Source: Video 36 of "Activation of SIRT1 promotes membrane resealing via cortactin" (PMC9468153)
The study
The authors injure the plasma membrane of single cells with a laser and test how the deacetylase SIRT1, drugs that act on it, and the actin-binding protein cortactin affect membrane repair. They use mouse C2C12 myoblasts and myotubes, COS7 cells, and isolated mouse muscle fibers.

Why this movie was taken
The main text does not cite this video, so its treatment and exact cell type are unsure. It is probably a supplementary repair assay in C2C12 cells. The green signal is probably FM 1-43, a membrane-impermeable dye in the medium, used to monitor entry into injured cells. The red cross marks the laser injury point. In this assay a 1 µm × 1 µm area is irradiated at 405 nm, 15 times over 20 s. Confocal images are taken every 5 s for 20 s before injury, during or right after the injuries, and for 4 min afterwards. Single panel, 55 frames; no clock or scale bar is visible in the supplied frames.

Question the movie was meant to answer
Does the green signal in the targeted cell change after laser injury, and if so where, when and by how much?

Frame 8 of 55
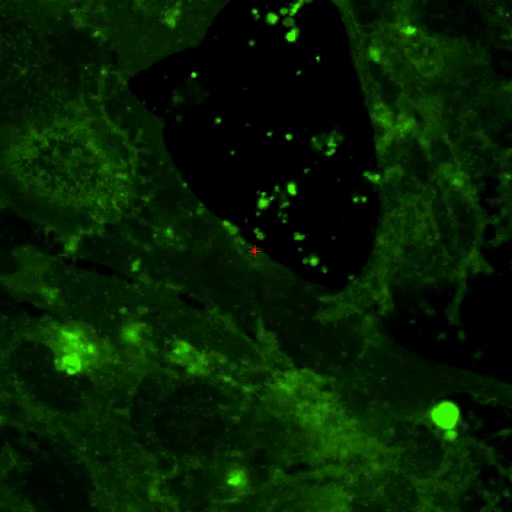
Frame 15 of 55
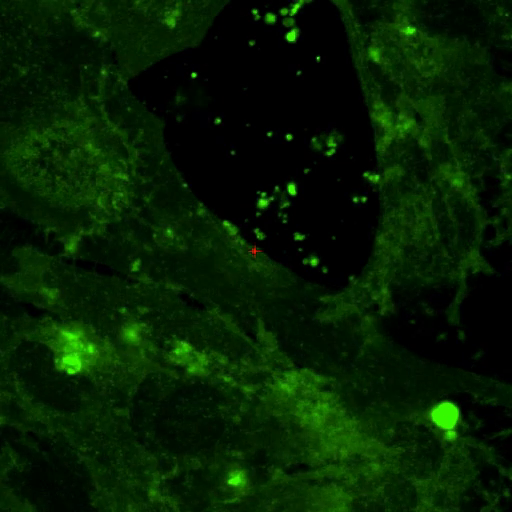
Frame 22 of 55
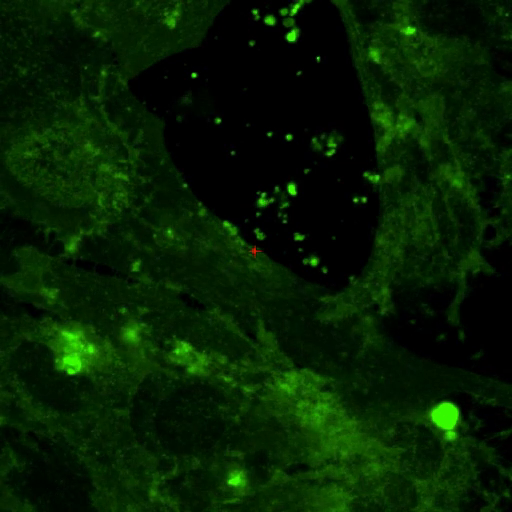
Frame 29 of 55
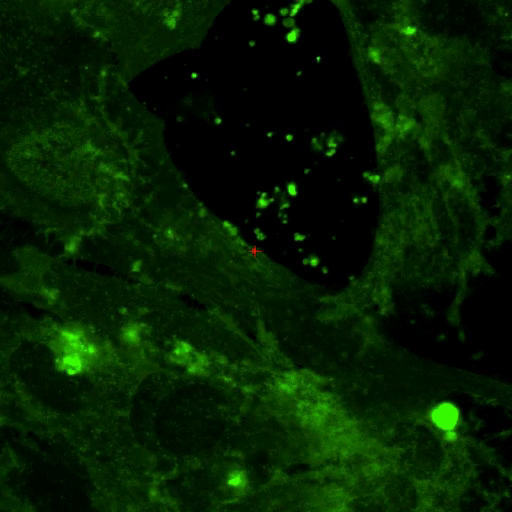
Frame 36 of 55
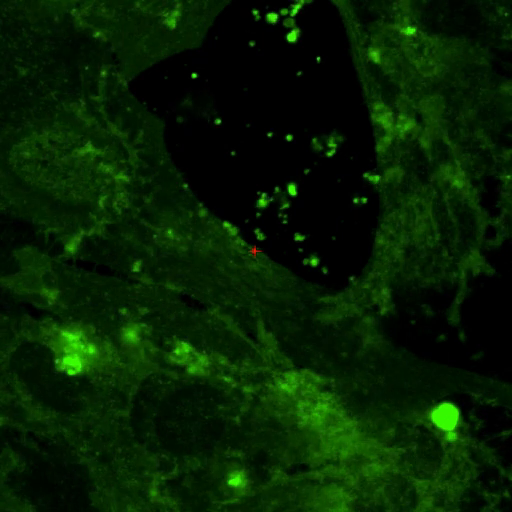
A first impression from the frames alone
Uninjured neighbour appears to lower or reshape its dome, starting when the target is wounded. Seen: in frames 1-5 the grainy zone is broad, with a brighter irregular ring and a darker, pitted centre. From about frame 6 (onset as measured in the earlier notes), its rim dims and moves inward. The centre fills in to a fine even grain by about frames 15-25, and by frame 55 only a small faint patch is left. Inference: a ring that fills in and then shrinks is what a section would show as it passes from inside a dome to its top, so either the focus rises or the dome sinks. Two details argue against a simple focus rise: the bright foot at this cell's lower edge seems to become more compact and brighter, and the substrate puncta stay about equally sharp. A real drop in cell height, through contraction, flattening or volume loss, would explain both. Known: wounded cells can release ATP and trigger calcium responses in neighbours, but nothing here reports either. The match in timing rests on one cell.

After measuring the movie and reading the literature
Bulge shrinks in wounded cell's measured region
In one movie a bulging, grainy patch close to a laser wound was steady for five frames and then shrank out of the imaged slice, but the authors drew it inside the wounded muscle cell, so it is not shown to be an unharmed neighbour, and neither its cause nor a true sinking was tested.

The finding's main premise does not hold up. Fig. S2c shows this same field as an NMN-treated C2C12 myotube, and the authors' outline of the injured cell encloses the 'neighbour'. The patch may be a bulge of the wounded myotube or a cell lying on it; one dye cannot tell. No Z-stack, identity marker, mock irradiation or calcium record is available, so cause and true sinking are untested.

The pixel observation does hold, in 1 patch of 1 movie. A bright ring around a pitted centre is steady for frames 1-5, then the rim loses 46% by frame 55, the centre fills in, and the edge closes to 0.64 of its starting size. The pre-injury change over four steps is -0.06; all 46 later windows are more negative. The onset is less sharp than this suggests. Frames 3-5 are the most heavily copied by the codec, so some change may be held back until frame 6. A scan of 204 blocks found comparable early slope changes elsewhere. The bright foot grows only after about frame 15. Closing is uneven between directions.

The size of the loss is local: 3 of 3 other regions keep their pattern (0.97-0.99) while the patch falls to 0.42. Still, one nucleus shrinks by 7% and a bright ball by 2.4%, while another nucleus does not. Slow focus drift, magnified by a shallow dome, remains a serious rival. Tissue west of the wound moves up to 1 px toward it and the foot 0.5 px, but the east side and the patch's projections show little or none, so pulling is only a hint.

None of four usable movies repeats it; in 8 regions the lowest area ratio was 0.87, against 0.36 here, but none had a comparable dome.

One consequence is measurable. In my approximate copy of the authors' outline, mean green rises 0.37 levels by frame 55, but 2.43 if the patch is left out. In this example, the fading patch masks most of the dye entry. Whether their n = 24 plot is affected is unknown.

The closest opened paper reports laser-induced contraction of an osteoblast straining its neighbours; wound signals to neighbours are also known. What is left is a possible height change in one bulge: real shape change 0.5, wound-caused 0.25, a separate uninjured cell responding 0.12.

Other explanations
1. Focus drift, 0.35. For: one nuclear outline shrinks 7% (5086 to 4710 px at f6 to f55 sampling), the bright ball 2.4%; a shallow dome magnifies small axial shifts; the laser step could disturb focus. Against: a second nucleus is unchanged (2804 to 2887 px), 3 other regions hold their pattern, puncta mostly keep their width though peaks vary up to about 15%, and one punctum widened from 15 to 24 px. Axial sensitivity was not calibrated.
2. Spontaneous shape change starting by chance, 0.15. Only 20 s of baseline.
3. Mechanical pull by the wound. For: patches west of the wound move toward it by 0.27 px early, peak 1.04, end 0.82; foot 0.10 to 0.54; lower cells within 0.1. Against: the east side moves only 0.04-0.25; the right margin ends at -0.03; single tracks disagree (a slit moves -0.76 px in x); few patches (10-33), no significance test. If the foot is part of the target, this is simply movement within one cell.
4. ATP or calcium signal: nothing measured.
5. Bleaching: rejected as main cause, centre brightens.
6. Codec: cannot make the 46% loss, but may sharpen the apparent onset.
7. Lateral drift, 1.3 px: too small.

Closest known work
Nearest: PMC2324012 (opened, passages): a laser pulse on one osteoblast raises calcium, the cell contracts and neighbours are strained laterally. Same: one laser-targeted cell, confocal, shape change in it and around it. Differs: lateral strain, no height, no FM dye wound. Left as new: only a possible height change in one muscle-culture bulge, of unproven ownership and cause.
PMC5769656 (opened, passages): wounded MDCK cells evoke purinergic calcium and cAMP signals in neighbours; no shape change in passages read.
PMC12516192 (opened, passages): wound lysate and ATP make Xenopus epithelia contract via P2RY2; embryonic tissue, perfused.
PMC6205812 (abstract only): injured osteoblasts release ATP, calcium responses in neighbours.
Seven searches in all, titles and abstracts only; none returned a matching case.

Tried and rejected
First dome region was placed too low; its values and break-point fits were dropped and remeasured. First tracking script failed, rewritten. Tracking inside the grain is unreliable and unused. Bleaching and lateral drift rejected as main causes; focus shift not excluded. The 204-block onset scan did not single out the zone. The earlier version called the patch an unwounded neighbour and counted nine searches; both are corrected. Late S1 frames are badly compressed.

